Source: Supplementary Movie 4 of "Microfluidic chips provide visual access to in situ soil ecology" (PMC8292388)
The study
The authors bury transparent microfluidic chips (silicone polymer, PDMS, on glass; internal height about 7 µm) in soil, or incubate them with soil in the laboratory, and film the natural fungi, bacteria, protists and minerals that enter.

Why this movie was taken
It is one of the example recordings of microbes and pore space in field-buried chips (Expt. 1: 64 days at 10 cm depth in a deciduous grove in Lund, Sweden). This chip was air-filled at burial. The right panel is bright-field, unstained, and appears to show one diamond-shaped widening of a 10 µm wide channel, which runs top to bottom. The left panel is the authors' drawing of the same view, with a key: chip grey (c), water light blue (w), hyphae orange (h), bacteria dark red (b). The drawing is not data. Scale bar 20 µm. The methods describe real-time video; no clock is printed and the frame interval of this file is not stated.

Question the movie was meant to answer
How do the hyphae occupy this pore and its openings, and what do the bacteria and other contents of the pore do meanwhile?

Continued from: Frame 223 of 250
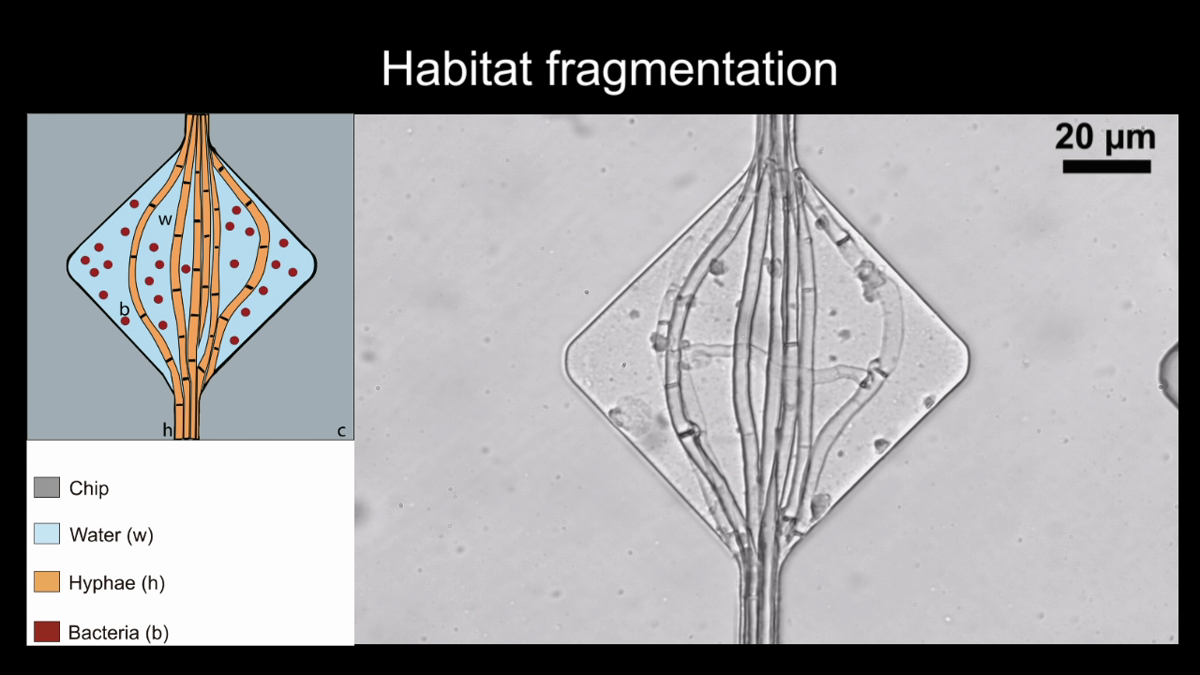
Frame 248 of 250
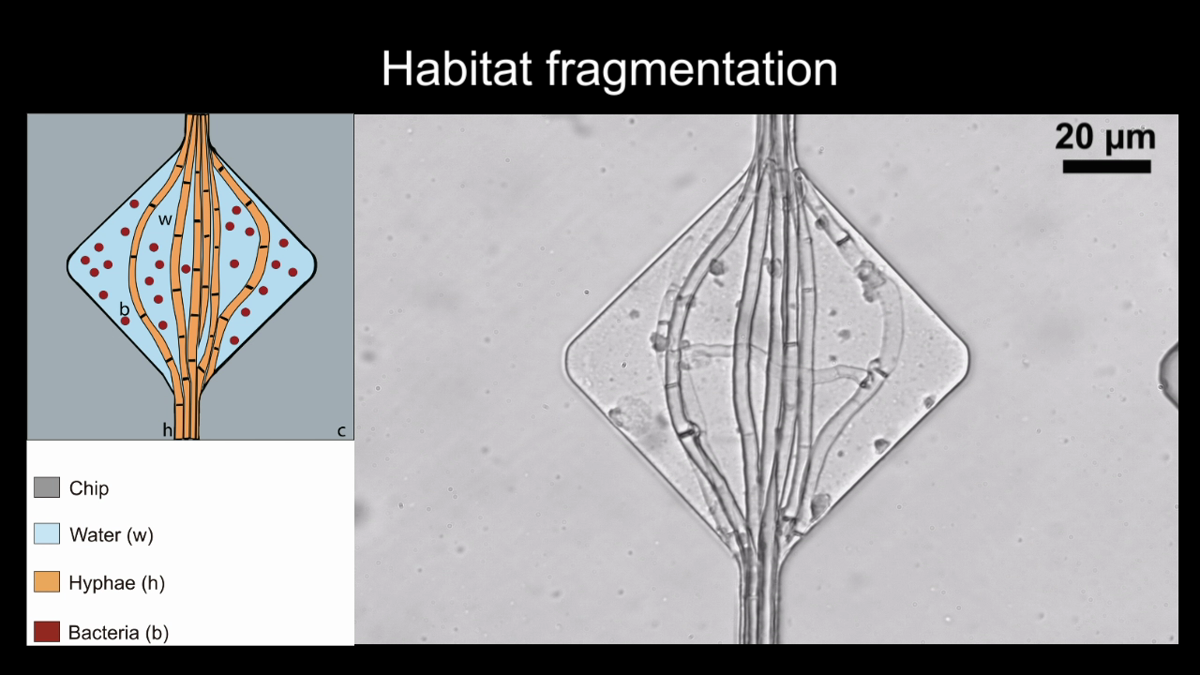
Bacteria are still swimming as the movie ends, in a fungal framework that has not changed. In a side pocket one cell runs about 6 µm in a nearly straight line between frames 237 and 247, reaches the flank of the outer strand and stays there at the close. The hyphae, septa, cross-hypha and attached particles all hold their places. If playback is near real time, the whole recording lasts about 8-10 seconds. A tip growing at 10 µm per minute would add only 1-2 µm in that time, and I see no clear free tip in this chamber, so lack of growth here says little about whether the fungus is alive. Organelles streaming at micrometres per second are not seen; these stretches may be vacuole-filled, resting or dead.

What the movie supports is a habitat divided but not sealed. Bacteria swim in the pockets and inner chambers, pause at or turn back from the main strands, and at least one has passed the thin cross-hypha. The bundled hyphae crowd both necks. In the upper neck small bodies shift by a micrometre or two, between or within the hyphae, but none is seen travelling through into the chamber, so the necks' effect on dispersal remains an inference.

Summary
A filamentous fungus has turned one soil-like pore into several connected compartments, and bacteria swim inside them. Its septate hyphae, mostly 3-4 µm wide and probably of a basidiomycete because clamp-like hooks span two septa, run as a bundle through both 10 µm necks and fan out in the chamber between, leaving hypha-free side pockets. One cross-hypha, about 3 µm wide, links or merely passes the strands. The chip was buried air-filled, but swimming cells, low contrast and the lack of any air-water boundary show that this pore now holds water.

The fungal architecture was complete at frame 1 and unchanged at frame 248. No hypha grew, no septum altered, no contents visibly streamed, and the larger particles and granular patch stayed put. The fine specks did move: several ran 4-17 µm on persistent courses and different headings, which neither Brownian motion nor a shared current explains, while many others jiggled in place. The frame interval is unknown; near real time, the movie would last about 8-10 seconds and the runs would be roughly 6-18 µm per second. That is too short to reveal hyphal growth, and the clear hyphae could be vacuolated, resting or dead.

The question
The hyphae crowd both necks, spread through the chamber and leave side pockets in every frame. The bacteria swim within these spaces and meet hyphae often. One was turned back by an outer strand (frames 128-144). Others rested against hyphal walls for ten frames or more before leaving (30-42, 98-110, 189-211), and one lodged between an outer strand and the central bundle (49-83). One clearly passed the thin cross-hypha (17-27), above or below it. No tracked cell crossed a main strand, but most tracks are short.

The pore is therefore divided but leaky, at least across its thinnest partition. In other microchannels, hyphae have blocked bacterial spread (PMC8548513). Here no cell is seen entering or leaving through a neck, so the necks' role as barriers remains inferred. The drawing's scattered bacteria are the authors' interpretation.

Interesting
1. Bacteria pause at hyphal walls. Hydrodynamic trapping, sticky walls or attraction to exudates could explain this. Pauses: high confidence; cause: low. Test by comparing residence times on live, killed and artificial fibres, with motile and non-motile strains.

2. A cross-hypha that lets a bacterium by seems to span the central bundle and end at the opposite strand's clamp. It could be a branch, or a fused bridge sharing resources. Apparent crossing of the bundle: moderate confidence; fusion: low. Test with confocal wall staining, then photobleaching of a cytoplasmic dye to detect exchange.

3. A neighbouring structure at the field's edge has the thick, dark outline that air-water boundaries show elsewhere in this experiment. Patchy wetting could mean hyphae helped bring water into this pore, but soil water could have entered unaided. Neighbour holds air: moderate confidence; hyphal cause: low. Test by mapping water and hyphae across many pores over time, with fungus-free controls.

4. One outer hypha has faint walls between a particle clump and a dark septum, and sharper walls beyond it. The fungus may have sealed off an emptied compartment, though depth could explain this. Low confidence. Test with focal stacks, a viability dye and electron microscopy of the septal pore.

